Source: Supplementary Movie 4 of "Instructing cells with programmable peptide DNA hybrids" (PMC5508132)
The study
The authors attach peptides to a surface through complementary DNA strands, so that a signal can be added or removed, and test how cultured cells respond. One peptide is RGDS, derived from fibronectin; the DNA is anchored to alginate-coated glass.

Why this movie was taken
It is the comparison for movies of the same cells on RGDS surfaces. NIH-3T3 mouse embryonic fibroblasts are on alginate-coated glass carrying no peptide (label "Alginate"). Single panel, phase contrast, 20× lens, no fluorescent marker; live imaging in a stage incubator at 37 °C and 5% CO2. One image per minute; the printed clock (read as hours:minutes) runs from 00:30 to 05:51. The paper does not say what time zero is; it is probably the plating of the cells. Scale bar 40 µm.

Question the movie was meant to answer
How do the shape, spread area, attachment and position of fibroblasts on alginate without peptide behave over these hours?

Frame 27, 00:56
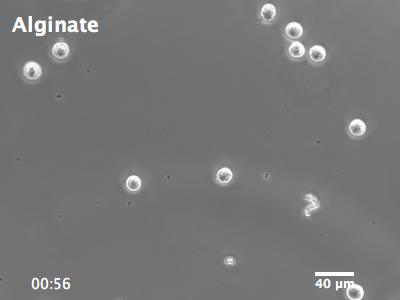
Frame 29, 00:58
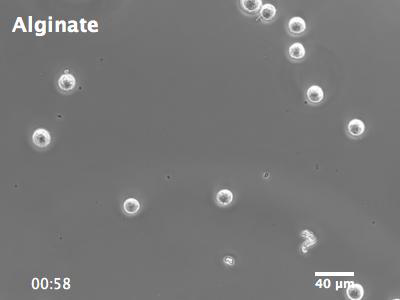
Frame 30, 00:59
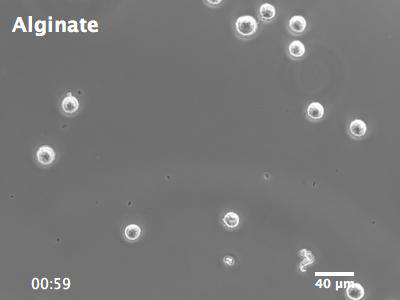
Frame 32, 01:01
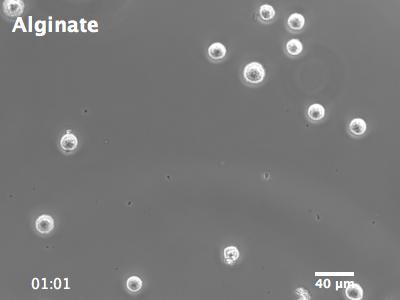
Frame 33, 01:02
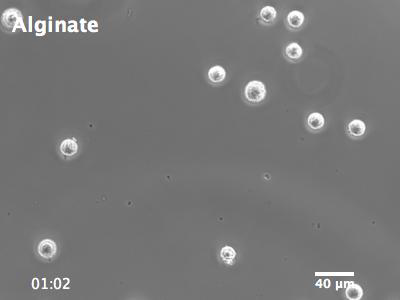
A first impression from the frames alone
Two cells creep upstream while still mostly round, before they flatten. Seen: the future first spreader shifts about 12 µm upstream between 00:56 and 01:06 while round, as nearby free cells travel the opposite way at about 20-30 µm/min. The upper central cell moves roughly 30-35 µm upstream between about 01:20 and 02:10, beginning while it still looks round, and then flattens abruptly. Most other held cells only wobble or slip downstream. Inference: net movement against the medium implies pulling on something, perhaps filopodia or membrane tethers too thin for 20x phase contrast, so traction may begin before visible spreading and mark which cells will succeed. A local eddy, or pivoting off a neighbour at first, could contribute.

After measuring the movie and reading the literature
Two round cells inch upstream before flattening
Two of eight mouse fibroblasts followed on bare alginate crept about 10 micrometres against the drifting medium while still round, but the other six flattened without doing so, and what pulled the two cells was not seen.

Two of the eight resident cells followed crept upstream while round, and all eight spread. The idea that creep marks the cells that will succeed therefore fails: six of six non-creepers flattened too, one after sliding 60 µm or more downstream. The mechanism could not be tested here, and a search for filaments on the two cells before spreading found none.

The movement itself is real. Cells drift across this field with a slow current and some are caught. The top cell came to rest against a neighbour, was jostled by a passing cell, and then climbed about 10 µm beyond its pre-bump place between 00:56 and 01:06, opening a clear gap; its outline changed only about 7 minutes later. The upper central cell climbed about 9 µm in 24 minutes at 0.33±0.04 px/min while round. Spikes then appeared, and it moved about 27 µm more at 1.1 px/min before flattening. The reader's 30-35 µm is thus right as a total, but about three quarters came after protrusions were visible. Round cells B, C, E, F and H, measured the same way, never exceeded 4.4 px upstream in 10 minutes or 4.9 px in 24. The central cell's 10-minute shifts are only slightly larger, so its case rests on persistence.

The current did not turn round. Free cells passed at about 20 µm/min, and a particle drifted down to the central cell as that cell climbed. Against this, one particle beside it stalled for about six minutes and a large free cell paused near the top pair's time, so flow near the surface may have been weak at moments. Nothing tracked was carried upstream by a matching distance.

The likeliest cause, inferred, is pulling on surface attachments. Both cells arrived slowly or slowed early, went back roughly along their arrival path, and in one the creep runs on into visible filopodial activity. One round cell on RGDS at 40x already has fine filaments. But both cells began in contact with a neighbour, and rebound may explain part of the first. On RGDS without evident flow, round cells also shift several micrometres or more in no shared direction, so movement before flattening is not peculiar to these two.

The source figures viewed, text passages and supplement report counts and areas, not this. Small transient forces before fast spreading are already published (PMC2581916). What is left is a modest two-cell example on bare alginate.

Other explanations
1. Rebound or pivoting off the neighbour: about 20% as main cause of A, less for D. For: A bumped f25-27; both in contact first; D swings sideways (x 222 to 212). Against: A ends about 10 px beyond its pre-bump place and separated; D continues long after separating.
2. Weak or locally reversed near-wall flow: about 10%. For: one particle beside D stalled about 6 min and one large free cell paused f33-35. Against: nothing tracked was carried upstream by more than about 3 px, and other tracers and cells passed downstream.
3. Pull from cell C on A: about 3%; C stays about 30 px to the left while A moves up.
4. Stage drift: under 2%; B, F, H and fixed specks stay put.
5. Segmentation or halo error, or asymmetric early shape change: about 5%; gaps A-B and D-E open visibly, but D's 10-min shift is near the noise.

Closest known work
PMC2581916 (opened): nearest. Mouse embryonic fibroblasts in phase P0 make blebs or filopodia, mostly hidden under the body in bright field, and bend pillars slightly and transiently before fast spreading. Same: early pulling before flattening, hidden structures. Differs: fibronectin, no flow, no whole-cell travel in the passages read. Left as new: two cells on bare alginate displaced about 10 µm against a current while round.
Openings only, not opened: PMC6689027 and PMC2910478 (filopodia bearing or linking contractile force); PMC10651737 and PMC6527389 (leukocytes crawling upstream, a different behaviour); PMC6310885 (fibroblast spreading modes).

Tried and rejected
Template tracker too noisy for micrometre shifts. First watershed link jumped from B to A at f26, and the C/K/free-cell tracks switched identity; per-frame centroids and boxed re-measurement were used instead. Automated tracer linking and ensemble velocities contaminated by fixed specks. Filament search before spreading: negative for A and D, although the same display shows D's spikes at f71-73. Creep as a predictor of spreading: rejected.

